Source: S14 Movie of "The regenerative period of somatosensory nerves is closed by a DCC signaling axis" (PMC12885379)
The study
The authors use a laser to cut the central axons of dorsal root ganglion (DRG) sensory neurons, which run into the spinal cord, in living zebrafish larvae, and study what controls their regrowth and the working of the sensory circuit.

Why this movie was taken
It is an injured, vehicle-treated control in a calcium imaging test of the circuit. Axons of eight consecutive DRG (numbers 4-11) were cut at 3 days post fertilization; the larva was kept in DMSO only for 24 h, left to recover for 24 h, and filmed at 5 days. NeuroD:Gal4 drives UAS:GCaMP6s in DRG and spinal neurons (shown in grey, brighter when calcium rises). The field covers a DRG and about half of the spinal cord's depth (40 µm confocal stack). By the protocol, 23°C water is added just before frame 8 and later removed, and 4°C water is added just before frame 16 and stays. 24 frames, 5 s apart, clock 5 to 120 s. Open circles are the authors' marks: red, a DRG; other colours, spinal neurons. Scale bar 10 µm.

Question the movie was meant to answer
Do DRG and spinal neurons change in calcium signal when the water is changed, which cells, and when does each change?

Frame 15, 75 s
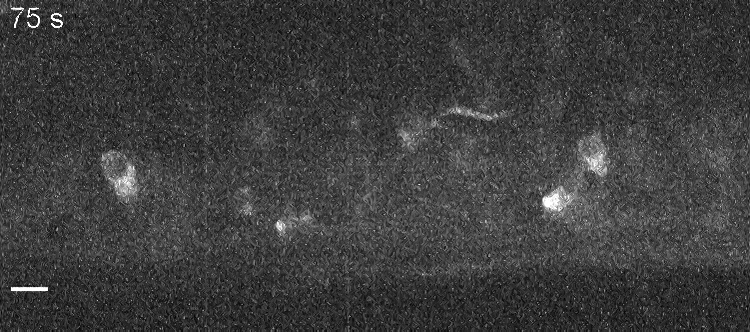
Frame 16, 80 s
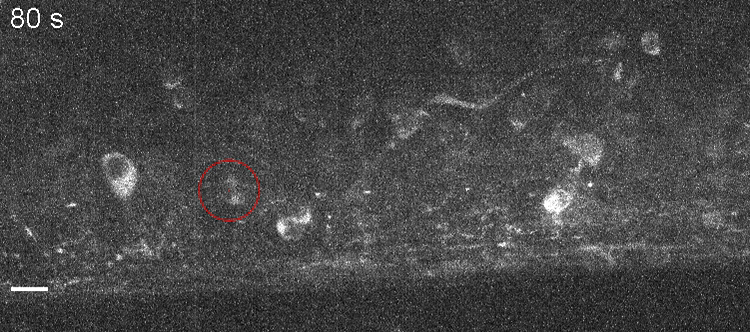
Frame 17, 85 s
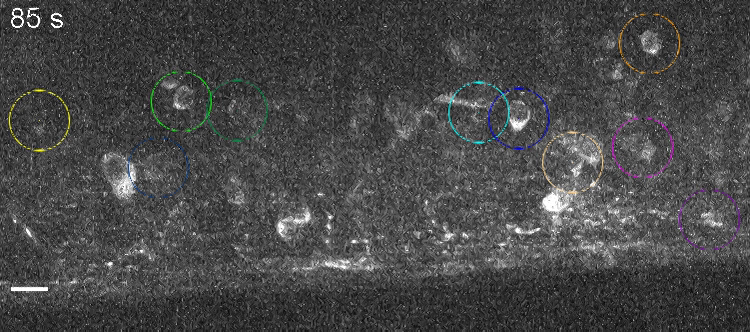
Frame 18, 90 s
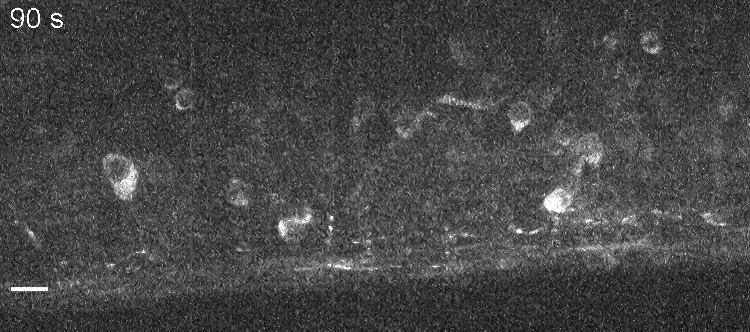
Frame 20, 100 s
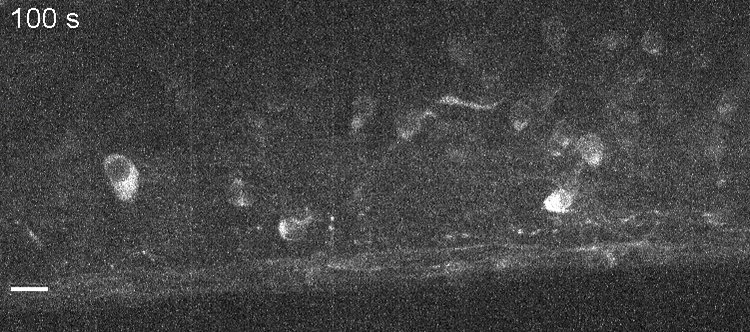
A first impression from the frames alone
Cold lights up beaded ventral fibres while most spinal somata and the marked DRG are still near baseline. Seen: dozens of puncta and short segments appear across the ventral cord at 80 s. At that time only a few somata show faint caps and the marked DRG barely exceeds its earlier level. Fibres and somata then peak together at 85 s, and the puncta fade in place while the cold stays. Established: DRG central axons enter the dorsal cord, so a predominantly ventral first signal is not the pattern expected from the DRG central projection alone. Inference: much of the first cold drive in this injured larva may travel in descending, local or other non-DRG axons that bypass the cut. Small processes also show calcium rises faster than somata, so the lead could be biophysical rather than anatomical.

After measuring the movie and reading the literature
Cold lights ventral cord fibres; lead is unproven
When cold water reaches this one injured zebrafish larva, beaded fibres in the lower spinal cord light up while the marked sensory ganglion changes little, but 5-second image stacks cannot show that fibres fire before cells or by which route the signal came.

Two things the idea needs cannot be tested here: the firing order within 5 s, and what the fibres are. Each frame is a projection of a 40 um stack taken every 5 s, with the DRG near one face and cold water added just before frame 16.

The beads are real. In this one injured fish, 0-9 spots per frame before the shift at 75 s become 99 at 80 s, 68 of them within about 22 um of the ventral tract, and they fade in place. The DRG rises little: its raw rise equals that of nearby cord, and its locally subtracted z runs from -1.2 to 3.3 with the outline chosen. It is weak, not proved silent.

Does the fibre signal lead? By region, moderately: with one shared offset, ventral cord has reached a median 71% of its 85 s rise by 80 s, against 37% for 13 somata, 9 of which lie below every ventral band. By individual spot, no: equal selection gives 66% ventral and 54% dorsal, and spots chosen at 85 s give only 29%. One dorsal fibre also lights at 80 s alone, though a focus shift in the frame before calls for caution. Several somata are partial caps at 80 s and full rings at 85 s, as expected if a rising response was sampled midway.

In three of three other movies cord spots also jump at 80 s, but with bright DRG and somata in the same frame. In one, the uninjured fish, ventral puncta light repeatedly before cold, first before any water, along the same row, with no matching DRG rise. The other three fish, this one included, show no such pre-cold row. So in one fish ventral puncta can be active without cold, injury or visible DRG activity. That makes network activity, motor or descending, the leading explanation for the puncta; it is inferred, and it does not show a route around the cut.

The paper measures somata and reports the delayed ones: 71.9% synchronous in injured DMSO fish against 97.8% uninjured, seven fish each (Fig 7). I found no fibre description in the passages read. The nearest opened work, from the same laboratory, already shows cold activating spinal cells and the effect of eight avulsions, using pErk staining (PMC6996490). What is left is a live view of ventral fibres in single fish. Fast single-plane imaging with descending, Rohon-Beard and DRG axons labelled apart, in cut and uncut fish, would decide.

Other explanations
1. Non-DRG axons (descending, local, Rohon-Beard) carry the first cold drive around the cut: about 15%. For: small, outline-dependent DRG rise; S13 puncta without a DRG rise, 1 fish; Rohon-Beard cells and DRG outside 4-11 were not targeted (protocol). Against: no labels, no order below 5 s, a dorsal fibre lit in the same frame, the S13 event is not cold-evoked, no such lead in 3 of 3 other movies.
2. Compartment kinetics, thin processes reporting calcium before their own somata: about 20%. For: ventral region ratio 0.71 against soma 0.37. Against: somata already bright at frame 16 in S13, S15, S16. Not separable here.
3. Scan order, focus shift and selection give the whole lead: about 10%. For: checks. Against: an unselected region lead remains, though scan order could still produce it.
4. DRG central terminals, spared, regrown, or from a DRG outside the field: about 4%. Against: ventral position and small rise of the visible DRG.
5. Motion or debris: about 1%; puncta hold position and decay smoothly.

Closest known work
Nearest opened: PMC6996490 (passages): same laboratory, 4 C activates DRG and spinal neurons during shivering, same eight-DRG avulsion, pErk-positive spinal cells counted. Left as new: only a live, subcellular view of ventral fibres in that response, in one fish per condition.
PMC12885379 (source, opened, passages): same movie; delayed somata, no fibres.
PMC9207214 (opened, passages): same NeuroD:Gal4;UAS:GCaMP6s; 96% of DRG neurons active in 4 C and 6.6% in 23 C, 3 dpf, 2 s intervals; DRG only.
PMC10545542 (not opened; abstract opening): V2a reticulospinal neurons in swimming, a possible source of such axons, other stimulus.
PMC6664352 (not opened; abstract opening): review of soma, axon and dendrite calcium signals.

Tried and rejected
Motion or noise as source of puncta: rejected. Per-spot proof of a lead: rejected, it reverses with the frame used to pick spots. First band-to-soma comparison used different backgrounds; redone with one shared offset, the soma median rose from 0.30 to 0.37 and the lead shrank but stayed. A flat statement that the DRG is silent: withdrawn, z depends on outline. A claim about the authors' z-score: withdrawn; raw z over all 24 frames is 1.5 at frame 16 in this 8-bit export with my outline, which cannot be compared with their 16-bit ROIs. Purely ventral onset: weakened by 1 dorsal fibre; a first mis-traced attempt missed it. General lead: small-spot against large-object 16/17 ratios are 0.77 v 1.19 (S13, very bright, unsuitable), 2.49 v 1.51 (S15), 1.64 v 1.60 (S16), no consistent order. Searches in checks were unproductive.

